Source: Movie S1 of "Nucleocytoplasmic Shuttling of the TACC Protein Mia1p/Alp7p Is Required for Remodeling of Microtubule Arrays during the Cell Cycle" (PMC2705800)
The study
The authors work on Mia1p/Alp7p, a microtubule-associated TACC protein of the fission yeast Schizosaccharomyces pombe, and its partner Alp14p/TOG. They mutate a predicted nuclear export sequence near the C-terminus of Mia1p and examine microtubules through the cell cycle.

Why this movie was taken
It films an interphase cell of the mia1-MutNES4 strain, in which four Leu/Ile residues of that sequence are replaced by alanine at the chromosomal mia1 locus, so the mutant protein is the only Mia1p present. A wild type movie was taken for comparison. The cell expresses Atb2p-GFP (alpha-tubulin), which labels microtubules; Mia1p itself is not tagged. Single greyscale panel, live cell. Each frame is a confocal maximum intensity projection of 7 planes 0.6 µm apart, with imaging at 30 s intervals; the file has 70 frames. No clock or scale bar is visible in the first and last frames.

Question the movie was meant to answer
How are the interphase microtubules arranged in this mutant cell, and how do their number, length, shape and position change over time?

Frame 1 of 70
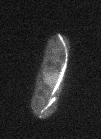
This fission yeast cell is in interphase, when microtubules form cytoplasmic bundles instead of a nuclear spindle. In wild type, roughly three to five bundles run along the cell's length. Their minus ends overlap, antiparallel, near nuclear-envelope organizing centres, while plus ends grow toward the tips, pause and shrink back, which helps centre the nucleus and mark the tips for polarized growth. From other work, Mia1p/Alp7p binds Alp14p/TOG and helps organize these arrays, and its loss leaves fewer, abnormal bundles. Here the only Mia1p has a mutated export sequence, so the movie asks whether interphase organization survives that change.

The array already looks sparse: Atb2p-GFP marks one long bundle and one short one. The long bundle bows along one side from a cell tip past a diffuse brighter region, probably the nucleus with its soluble tubulin. It is thickest beside that region, suggesting several overlapping microtubules, and thins toward the tip to perhaps one or two. The short bundle lies in the other half, thick on its nuclear side and tapering tipward, with a small spot at the cell end. A faint strand may link the two bundles, so they may not be independent. One frame cannot show polarity, dynamics or nuclear attachment.

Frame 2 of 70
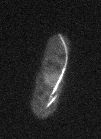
The short bundle has lost its tipward extension within one 30 s interval, while its thicker part persists. The thin strand that tapered toward the cell end is gone, along with the spot there, leaving a short rod that ends abruptly well short of the tip. This is probably a catastrophe: one or a few plus ends switched to shrinking and depolymerized back to the bundled part, where more microtubules overlap. The side that shrank suggests plus ends pointing tipward, the normal polarity. The loss is about a tenth of the cell's length, only a minimum rate because the start was not seen.

The long bundle still reaches the opposite tip along the same bowed path, so its tipward microtubules are comparatively stable so far. A sharper step now separates its thick segment beside the probable nucleus from the thin one, consistent with some microtubules ending there. Its general dimming is shared by the cytoplasm, so it need not mean polymer loss. A faint fragment remains between the bundles, leaving their linkage unresolved.

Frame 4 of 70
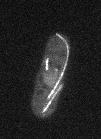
The array is being rebuilt on several fronts. A new, bright microtubule rod appears on the far side of the probable nucleus, then roughly doubles in length within 30 s. Its nuclear-side end stays nearly still while the other end extends tipward, fitting nucleation near the nuclear edge with a growing plus end. Its brightness suggests more than one microtubule, and a fainter speck at the nuclear edge could be another nucleation site.

The short bundle has recovered from its shrinkage, regrowing almost to the cell end. It also sends a fainter strand back alongside the long bundle, so it probably contains antiparallel microtubules, rather than only the tipward polarity suggested earlier.

The long bundle's thick segment has shortened, probably as an overlapping microtubule depolymerized. Its thin arm now bows more and curls around the cell tip, as expected if polymer keeps growing against the cortex instead of undergoing catastrophe, though sliding could contribute.

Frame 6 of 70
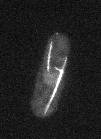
The bowed microtubule arm has broken, and both pieces have depolymerized. A gap opened at its sharpest bend near the cell tip, detaching the curled end while the attached part straightened, fitting release of compression built up by growth against the cortex. The attached piece then lost about a fifth of the cell's length within 30 s, as expected of a new plus end without a stabilizing GTP-tubulin cap. The detached piece is reduced to a spot at the tip. Buckling probably caused the break, though enzymatic severing remains possible.

Meanwhile, the two bundles have closed together into one straight, thick bundle beside the nucleus, probably by crosslinking along their overlap. The nuclear-edge speck has become a short strand meeting this bundle at an angle, suggesting a microtubule nucleated there and grew toward it. The rod opposite keeps extending tipward at about a tenth of the cell's length per 30 s, its nuclear-side end nearly fixed, strengthening the growing plus-end reading.

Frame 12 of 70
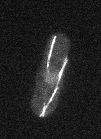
The mutant cell keeps just two main bundles, but their microtubules are being redistributed. The rod that had been extending reached its cell end within about a minute, and its growth then stalled there for roughly two minutes. It bowed gently against the cortex before straightening, without a visible catastrophe. A faint extension at its nuclear side lengthened along the nucleus, then withdrew, so that end is not permanently fixed.

The angled strand disappeared within a minute, either zippering into the long bundle or depolymerizing. That bundle then lost its continuous thick overlap: it now has bright segments beside the nucleus, farther along and at the tip, separated by a thin stretch. Local depolymerization, sliding of overlapping microtubules, or both could explain this. The bright tip segment has a short side prong, perhaps a poorly bundled microtubule or one turned back at the cortex. The bundle's opposite end retracted, then slowly regrew, but remains well short of the other tip.

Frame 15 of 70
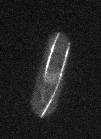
The long bundle is becoming a nearly tip-to-tip array as its shorter end regrows. That end advances by about a tenth of the cell's length within 30 s, then more slowly, as expected of plus-end growth, though outward sliding could contribute. Its thick stretch beside the probable nucleus shrinks to a small spot, leaving less overlap there, while a brighter segment appears farther tipward, so microtubules are probably being lost and repositioned within the bundle.

At the opposite tip, the side prong first lengthens and splays into a V, then vanishes within 30 s as the arm becomes a smooth curve. It either depolymerized or zippered into the bundle.

The rod across the cell bows against its tip and straightens. Its nuclear-side end then advances along the nucleus by about a tenth of the cell's length, while its tipward part thins. Cortical pushing could have slid it inward; growth at one end with partial shrinkage at the other fits too. Only two main bundles remain.

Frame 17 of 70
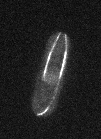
The long bundle now spans both cell ends and is probably under compression between them. Its shorter end grows about a tenth of the cell's length in 30 s, reaches the cortex and then almost stalls, turning inward along the tip. In the next 30 s, thick segments of both bundles shift away from that tip while thin strands keep contact with it, and the long bundle's opposite end changes from straight to sharply curled. Plus ends polymerizing against the cortex could push the bundles backward in this way, although growth and shrinkage at segment ends could mimic some of the shift.

The long bundle's overlap beside the probable nucleus has also been rebuilt: the small spot and the separate bright segment are now one thick stretch, fitting growth of another microtubule along the bundle, or sliding. Beyond the nucleus, the arm fades to a faint, patchy strand leading into the bright curl, perhaps a single microtubule or one near breaking. The rod's shifted thick segment favours the inward sliding suggested earlier.

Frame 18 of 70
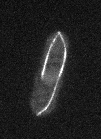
The long bundle keeps growing against the cortex, and its plus end is now guided along the curved cell tip until it meets the rod's end at a small bright spot. The bundle bows outward just behind the tip, as expected of a growing polymer under compression. Because this is a projection, the two ends may only overlap in view rather than being joined.

On the far side of the nucleus, the patchy strand has become a continuous arm while the curl it feeds has dimmed and opened into a shallow kink. A microtubule growing along the strand, or polymer sliding back from the curl, could fill it this way; a shift in focus could contribute. The arm has not broken, so the weak point suspected earlier has held or been reinforced.

The long bundle's thick overlap shifts slightly back toward the tip and is dimmer in its middle, so its microtubules are probably still being redistributed. The rod's nuclear-side end barely moves. There are still only two main bundles.

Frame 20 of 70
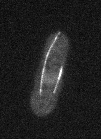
The long bundle has collapsed from both ends to about a third of the cell's length, probably because microtubules at each end underwent catastrophe after growing against the cortex. Both ends first pull back modestly, and the kinked arm straightens as its tip contact is lost. Over the next 30 s, one end loses about a quarter of the cell's length and the other about a fifth, faster than the growth seen so far. Shrinkage from both ends supports antiparallel microtubules with outward plus ends. The thick stretch beside the probable nucleus survives almost in place, as expected of a stabilized or anchored overlap. The bundle also leaves the rod behind at the tip, so they were not lastingly joined.

Meanwhile, the rod's inner end grows past the nucleus by roughly a tenth of the cell's length per 30 s, while its other end stays at the tip. Its thick segment fades into a thin strand, so overlapping microtubules probably slid apart, or one depolymerized as another grew.

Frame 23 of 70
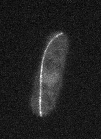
The mutant cell has lost a whole bundle and now relies on a single one. The remnant of the collapsed long bundle keeps depolymerizing. Within 30 s it loses its thin arm and is cut to a bright stub about a tenth of the cell's length beside the probable nucleus, and 30 s later the stub is gone. The overlap was therefore not durably stabilized, as I suggested last time. In wild type, shrinkage usually stops at the overlap, leaving a stub that regrows; here that rescue or anchoring failed, perhaps because Mia1p-Alp14p function is impaired, though one event cannot prove it.

Meanwhile, the former rod's free end grows by just over a tenth of the cell's length per 30 s and reaches the far tip within a minute. Spanning the cell, it then bows outward and curls along the opposite tip, as expected if continued polymerization compresses it. Brighter patches beside the nucleus and near the newly reached tip suggest it contains more than one microtubule in places. No replacement bundle has nucleated visibly.

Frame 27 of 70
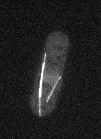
The mutant cell restores a second bundle by nucleating anew, while its sole remaining bundle comes apart and then re-forms. About 90 s after the old stub was lost, a short rod appears at the nuclear edge across the cell, close to where that stub had been, so the same organizing site may have been reused. Its nuclear-side end stays nearly fixed while the other extends by just over a tenth of the cell's length per 30 s, fitting plus-end growth from a nuclear-edge site. Nucleation is thus infrequent here, not abolished.

The spanning bundle first nearly parts between nucleus and tip, leaving a segment at that tip and a thick segment beside the nucleus, while its far arm curls further around the opposite tip. Overlapping microtubules probably slid apart or one depolymerized, though breakage is possible. A dimmer strand then extends into the gap, and 30 s later the bundle is continuous. As it reconnects, the curled arm straightens and withdraws, then shortens by about a fifth of the cell's length in 30 s, probably after catastrophe. Meanwhile the thick stretch lengthens, suggesting renewed overlap through growth, sliding, or both.

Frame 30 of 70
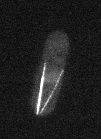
The mutant cell now has both bundles directed to the same tip, leaving its other half almost without visible microtubules. The older bundle loses another tenth of the cell's length from its far arm in 30 s, then stops at the edge of its thick overlap and holds there for a minute. Overlap can therefore still coincide with arrested shrinkage in this mutant, so the earlier loss of a whole bundle was not an invariable outcome.

The thick stretch then shifts toward the occupied tip at both edges, keeping roughly the same length and exposing a thin strand behind it. This suggests one microtubule sliding or treadmilling along another, though separate growth and shrinkage could mimic it.

The newer rod grows until it reaches that tip. Its leading end then slows, but the rod keeps lengthening about as fast because its nuclear-side end moves backward along the nucleus. Cortical pushing on a weakly anchored rod would explain this, as would antiparallel growth at that end.

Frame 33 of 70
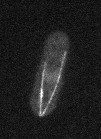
The two bundles now behave oppositely: the newer one extends into the half that had lost its microtubules, while the older one loses overlapping polymer. The newer rod's free end passes the probable nucleus at a little under a tenth of the cell's length per 30 s, while its other end stays at the tip. It now spans about three-quarters of the cell. This steady rate is close to earlier plus-end growth, so antiparallel growth is plausible, though polymerization at the occupied tip pushing the whole rod backward would look the same. Its gentle bow along the cell side permits either.

The older bundle's thick stretch shrinks from nearly half the cell's length to about an eighth, receding from both the nuclear and tip sides. Its outer ends change little overall, so loss of an overlapping microtubule explains this better than two microtubules simply sliding apart. Thin polymer still connects the remaining overlap to the tip and past the nucleus. No third bundle appears.

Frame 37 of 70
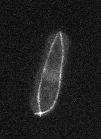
The mutant cell turns its two bundles into two thin, tip-to-tip arrays that are probably compressed between the cortices. The newer rod grows steadily at about a tenth of the cell's length per 30 s and reaches the far tip within 90 s. It then bows sharply at its other end, which curls along the original tip and crosses the older bundle's end at a bright spot. Continued polymerization between two cortical contacts explains this buckling, and no catastrophe follows yet.

The older bundle loses its last thick overlap within 30 s, yet a thin strand persists, so that overlap was not needed to hold the polymer together at that moment. Its free end then extends to the far tip, mostly in the last minute and apparently faster than earlier growth. Outward sliding, or a strand too faint to follow at first, may contribute. This bundle now bows too. Small bright patches beside the nucleus could be short overlaps. Still no third bundle appears.

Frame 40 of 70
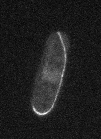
The mutant cell has almost fallen back to a single bundle for the second time, after the older bundle parted and both pieces depolymerized. A gap of about a quarter of the cell's length first opens beside the probable nucleus, leaving one piece on each side still reaching its tip. The piece near the curled tip vanishes in the next 30 s. The other dims while its inner end stays at the nuclear edge, and 30 s later it is reduced to a barely detectable trace there. A compressed bundle could have snapped, or a small remaining overlap come undone, exposing ends that depolymerized. Only the piece touching the nuclear edge leaves any remnant, so attachment there may have slowed its complete loss. Losing the thick overlap may have left this bundle vulnerable.

The newer bundle outlasts it and keeps growing slowly: its end advances around the tip and up the opposite side, while its shaft bows outward. Continued polymerization without catastrophe, guided by the cortex, explains this. The brighter curl may hold more than one microtubule. No replacement has clearly nucleated.

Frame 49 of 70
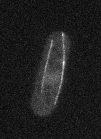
The mutant cell recovers a second bundle while its remaining one finally collapses at the curled tip. From the dim trace left at the nuclear edge, a faint strand lengthens along the old bundle's path and reaches the tip within about two minutes. Rescue of surviving polymer is therefore likely, though fresh nucleation at that edge remains possible. The strand thins almost to a gap just tipward of the nucleus, fills in again, and then extends past the nucleus at its inner end.

In the last 30 s this strand leaves its tip by about a tenth of the cell's length, while its inner end, which had just been advancing, almost stops. The strand becomes shorter, so this fits a catastrophe at the tip better than sliding, although some sliding could contribute.

The long bundle's curled end nearly stalls for about three minutes, then loses over a third of the cell's length within one minute. Catastrophe after prolonged cortical contact is likely, with breakage as an alternative. Its shaft straightens, as expected once compression is released. A bright spot on it may mark a small overlap.

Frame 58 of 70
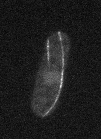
The mutant cell falls back to a single bundle for a third time, then builds a new one from just outside the nuclear edge. The strand that had left its tip depolymerizes within a minute to a faint remnant at the nuclear edge, probably after catastrophe, and the remnant disappears over the next two minutes. About a minute later a short bent fragment appears with its inner end within roughly 6% of the cell's length of the nucleus. It straightens into a rod whose outer end grows toward the tip while its inner end changes little, leaving a faint tail toward the nucleus. Nucleation near the nuclear envelope with a growing plus end fits this, though whether it is attached there cannot be seen; the bend could be one buckled microtubule or two short ones meeting.

The surviving bundle first shortens by about a fifth of the cell's length, while its overlap extends tipward. That overlap then recedes toward the nucleus and is gone within two minutes, yet thin polymer persists. Its free end regrows for a minute, loses about 15% of the cell's length in 30 s and ends in a bent, brighter segment, then is rescued again. It regrows at just over a tenth of the cell's length per 30 s, reaches the far tip and bows, presumably under renewed compression, as a brighter stretch reappears beside the nucleus.

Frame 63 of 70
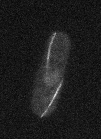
The mutant cell keeps two bundles, but the older one loses its whole far half, leaving each bundle facing a different tip. The older bundle first shrinks by about a sixth of the cell's length at the end nearest its overlap, then stops and regrows to that tip within a minute. This rescue shows that shrinkage near an overlap can still be reversed here. The overlap moves the same way, fitting sliding driven by polymerization against the opposite cortex, or new growth along the bundle.

The opposite arm then kinks where a bright outer segment meets a dimmer stretch, and about 45% of the cell's length vanishes within 30 s. That exceeds earlier single-end losses, so the arm probably broke or came apart at the kink, exposing several ends to depolymerize. The remnant then shortens more slowly beside the nucleus.

The newer rod reaches its tip, begins bending there and extends a faint strand along the nucleus, so it need not remain detached from it.

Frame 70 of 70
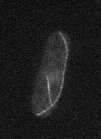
The mutant cell ends as it spent most of the movie, with two bundles or fewer: one long, compressed bundle and one shrinking. The older remnant was rescued. Its free end regrows past the nucleus at roughly a tenth of the cell's length per 30 s, reaches the far tip, then curls as the shaft bows, fitting polymerization between two cortices.

As that bundle's overlap dims, a prong splays from its tip-side end, perhaps an overlapping microtubule coming unzipped, though branch nucleation is possible. The prong barely lengthens at first. Within 30 s the gap to the newer rod then closes, making one straight strand, probably by growth from both sides or sliding of the rod.

The rod's outer end meanwhile leaves its tip and shortens by about 15% of the cell's length per 30 s, probably after catastrophe, back to the nuclear edge. Its other end stays at a junction on the long bundle, suggesting crosslinking, although projection could mimic contact.

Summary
Fission yeast interphase microtubules normally form several bundles, with antiparallel overlaps near the nucleus and plus ends growing toward the tips. In this mutant, Atb2p-GFP shows usually two main bundles that are repeatedly lost and rebuilt. Early on, one bundle bowed and broke at a tip (by 2.5 min) while a second grew from the nuclear edge. The first later spanned the cell (8 min), collapsed from both ends (9.5 min) and vanished, leaving one bundle (11 min). A new one had nucleated by 12 min, 90 s after the old stub was lost. By 18 min both bundles ran tip to tip and buckled; one then parted and dwindled to a dim trace (19.5 min). A faint strand growing from there restored two bundles by 24 min but was lost again, and by 28.5 min a new rod had formed from just outside the nuclear edge. At 34.5 min a long, bowed bundle met a shrinking one. Growth was about a tenth of the cell's length per 30 s, with faster losses after probable catastrophe or breakage, several of them rescued.

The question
This cell has few interphase bundles, usually two and at times one (frames 23 and 54). They run roughly lengthwise but become long and thin, often reaching both tips, bowing along the cortex and curling around the ends (frames 17, 23, 37, 40, 70). Length ranges from short stubs to more than the cell's length. Position changes through growth, collapse, apparent sliding and occasional nucleation (frames 20, 27, 58). Overlaps are transient and sometimes vanish. In the wild type movie, the two cells also have bundles that reach both tips and bow at times, so spanning alone is not the defect. They differ in number and order: nearly every cross-section of the mutant held at most one bundle in 13 of 70 frames, against 1 and 0 of 69 frames in the two wild type cells. In the wild type cell whose overlaps were followed, these mostly stayed near mid-cell and shrinking bundles often left stubs that regrew. Loss of Mia1p/Alp7p also reduces array number in other work [PMC4749977], but there it slows growth two- to threefold, which cannot be judged here without a scale. Polarity, microtubule number per bundle and nuclear attachment are unresolved, and one mutant cell cannot establish the phenotype.

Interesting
1. The probable nucleus stays near mid-cell, at about 54% of its length, although bundles are often one-sided (frames 23, 40, 70). Sparse pushing may suffice, or position may be maintained without it for this long; other work finds slow, actin-dependent nuclear movement without microtubules, though centring is then less accurate [PMC8015250]. The position is fairly certain, the cause is not. Test by tracking Cut11-mCherry with tubulin, with and without carbendazim.

2. Bundles keep growing after cortical contact. One kept contact with a tip for about nine minutes (frames 30 to 48), the last three with its curl nearly stalled, whereas wild type microtubules have a median tip dwell of 36 s in other work [PMC3282699]. Catastrophe at tips may be delayed, or a sole bundle may have more free tubulin, or microtubules within the bundle may be replaced unseen. The long contact is certain; delayed catastrophe of individual ends is not. Test with tagged Mal3, Tip1 and Klp5, and at altered tubulin levels.

3. Thin polymer can persist after its thick overlap disappears, yet some bundles part near the nucleus (frames 37 to 40, 58). Mia1p has been proposed to crosslink microtubules and stabilize new overlaps [PMC2996303], so weak crosslinking could let overlaps slide apart; alternatively single microtubules may span the cell. Overlap loss is moderately certain, since bleaching dims weak signal. Test with Ase1 for overlaps, Alp4 for minus ends, and bleached marks to separate sliding from growth.

